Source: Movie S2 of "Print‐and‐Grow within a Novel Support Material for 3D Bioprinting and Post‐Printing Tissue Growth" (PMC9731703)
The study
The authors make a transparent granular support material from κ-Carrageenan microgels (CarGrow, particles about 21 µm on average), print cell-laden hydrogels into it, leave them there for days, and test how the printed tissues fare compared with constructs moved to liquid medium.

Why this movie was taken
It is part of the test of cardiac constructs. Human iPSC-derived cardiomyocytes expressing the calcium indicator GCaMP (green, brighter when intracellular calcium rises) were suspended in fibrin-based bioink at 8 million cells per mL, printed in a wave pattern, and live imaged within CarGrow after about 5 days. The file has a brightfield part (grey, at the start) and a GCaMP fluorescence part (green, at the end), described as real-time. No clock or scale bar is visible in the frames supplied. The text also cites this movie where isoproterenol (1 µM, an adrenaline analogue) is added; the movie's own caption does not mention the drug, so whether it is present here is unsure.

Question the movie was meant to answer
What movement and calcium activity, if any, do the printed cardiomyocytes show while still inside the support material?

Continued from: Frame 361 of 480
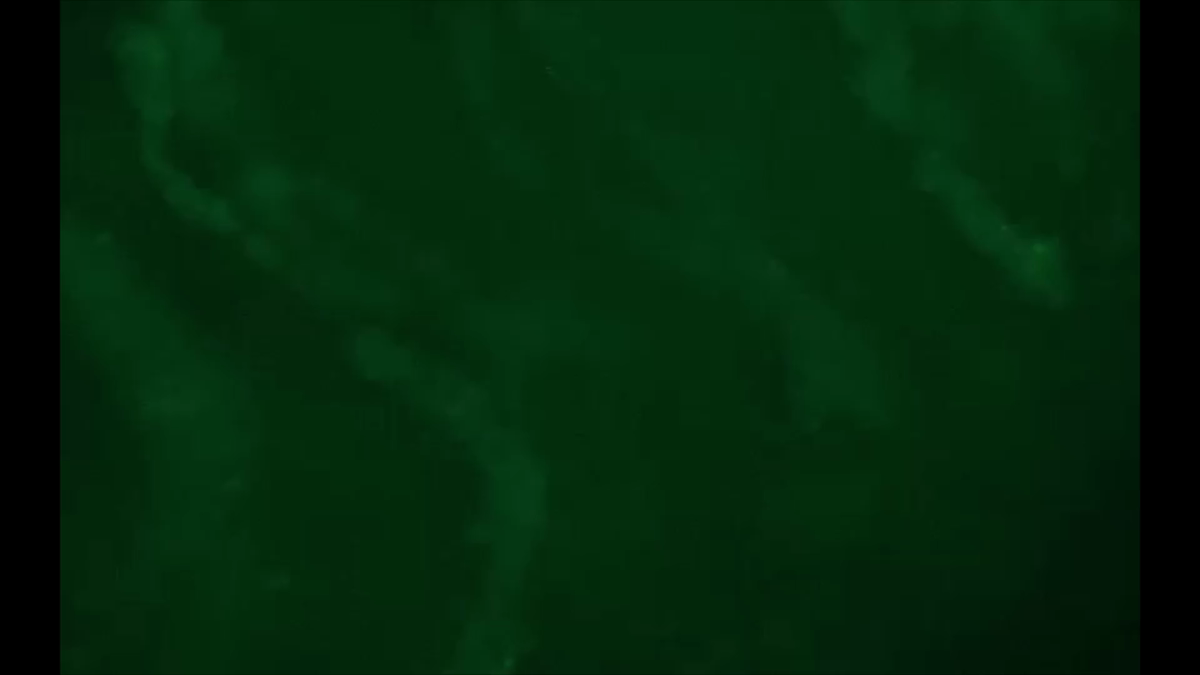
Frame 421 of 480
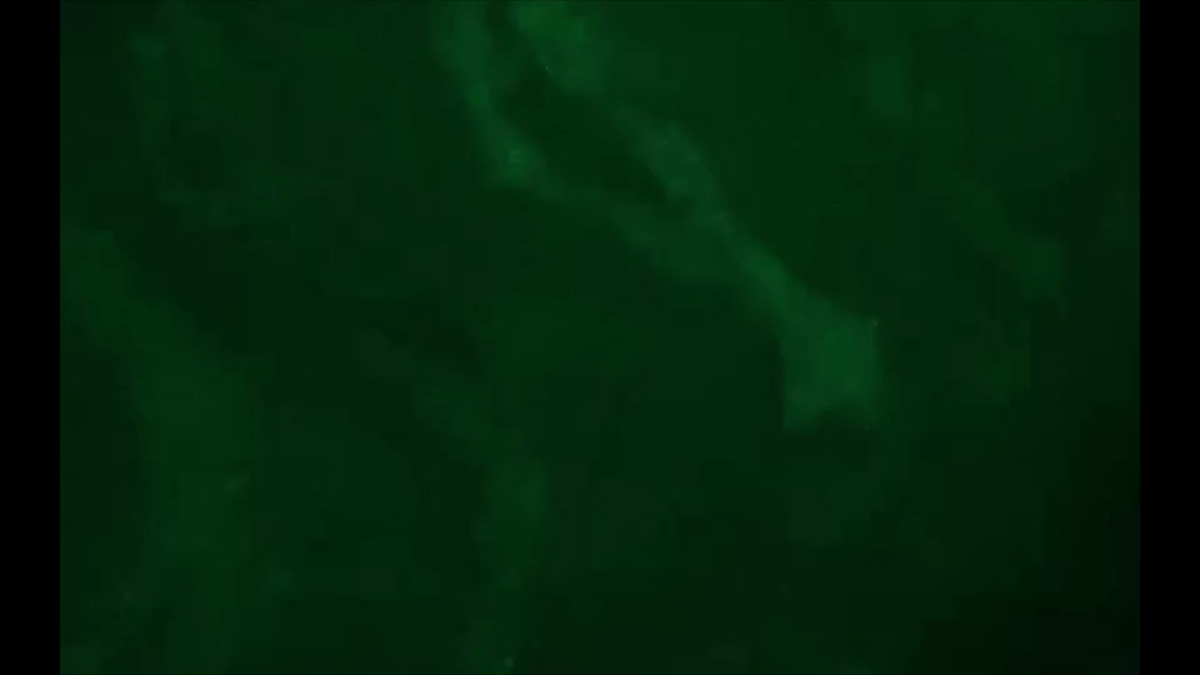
The cardiomyocytes keep cycling calcium strand by strand, so pacemaking still looks local, not tissue-wide. After a dim spell in which only the far-side strand's lower part lights, the outer corner of the thick strand's blunt end glows alone at frame 373, and by 379 the whole strand is bright up to its upper segment. The slender strand joined to the side branch peaks last, at 385. The curved strand and its slender neighbour flash at 397, and the beaded strand follows at 403, the same one-image lag as in earlier rounds, so these tissues are probably coupled. The free-ended strand fires at 409, mass before tip, and the thick strand fires again at 415 from the blunt end and side branch, reaching the upper segment at 421.

In every thick-strand event so far the wave climbs from the blunt end to the upper segment in roughly a quarter of a second at a usual real-time rate, which suggests one stable pacemaker and reliable conduction.

Its flashes average about 38 frames apart, or 1.3 to 1.6 seconds, against 54 between its brightfield beats. The free-ended strand has also quickened, from about 84 frames to 54. Isoproterenol, warming, light exposure or a different recording speed could each explain this, and nothing in the movie separates them.

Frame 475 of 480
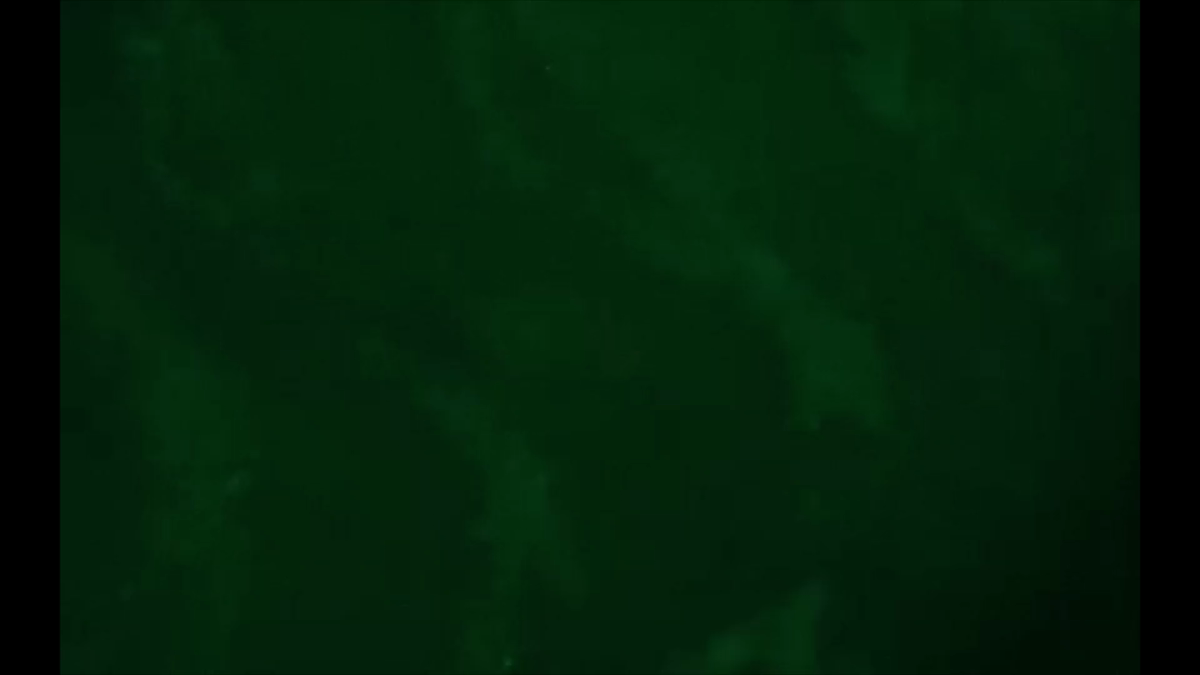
The cardiomyocytes complete another round of local calcium transients, and the strands still fire in turn. As the thick branched strand dims, GCaMP brightens in the lower part of the far-side strand, then in the curved strand together with the slender tissue beside the beaded strand at frame 439. The beaded strand follows at 445, the same order as in every earlier round, so excitation probably passes among these tissues with a short, steady delay.

The thick strand then fires from the outer corner of its blunt end and its side branch at frame 451, and by 457 its upper segment is bright too. As it fades, the free-ended strand's mass and neck light at 463, and its tip stays brightest at 469. The upper part of the far-side strand lights with that tip, as it did in the three rounds before; tissue beyond the field could link them, or they may simply share a similar rate.

The thick strand's flashes remain 36 to 42 frames apart, about 1.2 to 1.75 seconds at a usual real-time rate. The curved strand runs slightly slower, at about 40 frames, so its lag behind the thick strand has grown over the rounds, as expected of separate pacemakers. Most strands end dim, as SERCA and the sodium-calcium exchanger probably clear calcium. The printed cells therefore fire inside CarGrow without tissue-wide synchrony; any isoproterenol effect remains untestable here.

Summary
Printed iPSC-derived cardiomyocytes have compacted into cable-like strands within CarGrow. In cardiomyocytes generally, excitation admits calcium, the sarcoplasmic reticulum releases more, and myosin shortens the cell until SERCA and the sodium-calcium exchanger clear it. In brightfield (frames 1 to 235, roughly 8 to 10 seconds at a usual real-time rate), the strands beat while loose particles stayed still. The free-ended strand contracted near frames 13, 97 and 181, and the thick branched strand near 37, 91, 145 and 196, its blunt end retracting by about 4 to 5% of its width. The curved strand twitched near 58, 145 and 202.

GCaMP then showed calcium rising and falling in each strand on its own schedule (frames 241 to 475). The thick strand fired about every 38 frames (1.3 to 1.6 seconds), the curved strand every 40 and the free-ended strand every 53 to 54. Within strands the order was repeatable: blunt end to upper segment, rounded mass to tip, curved strand then beaded strand. Fibrin and microgels probably limited shortening and helped restore length. Local pacemakers, with good conduction inside strands and little between them, probably explain the staggered firing.

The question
The movie answers directly. The cardiomyocytes move: three strands show repeated, reversible, regionally ordered contractions while still inside the support. They also produce repeated calcium transients in the same strands. Brightfield and fluorescence were shown separately, so individual twitches cannot be matched to transients, but the order agrees: in the thick strand the lower tissue shortens first in brightfield and lights first with GCaMP, and in the free-ended strand the mass leads the tip in both. Firing is not tissue-wide. The thick and free-ended strands beat faster in the fluorescence part, by about 40% and 55%. Isoproterenol raises beating rate in heart tissue (rat atrium, PMC4519109), but the time of any addition is unknown and the two clips may have been recorded at different speeds, so the movie cannot assign the change to the drug. Nor does it show how CarGrow compares with liquid culture.

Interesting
First, neighbouring strands run at different rates, and the lag between thick and curved strands grows from about 13 to 22 frames over six rounds, as expected of independent pacemakers. I am confident about the staggering, less so about the gaps that cause it. Pacing one strand while recording the others, optical mapping of voltage, and connexin-43 staining would test it. The far-side strand's upper part lights with the free tip in four rounds running, which could reflect a link outside the field or chance.

Second, waves cross narrow necks and branch points every time, with delays of about one image (roughly a fifth of a second). In patterned iPSC-derived atrial-like cells, a narrow isthmus also conducts one-to-one at moderate rates and blocks intermittently only under faster pacing (PMC6610482). I am fairly sure of the order, but the coarse sampling makes any speed unreliable. Faster imaging with paced stimulation would show whether these necks slow or block conduction.

Third, calcium signals that are easy to see accompany only small shortening. The cells may have immature sarcomeres, or the matrix may restrain them; this is tentative. Simultaneous motion and calcium recording before and after releasing strands from CarGrow, plus sarcomere staining, would distinguish these.

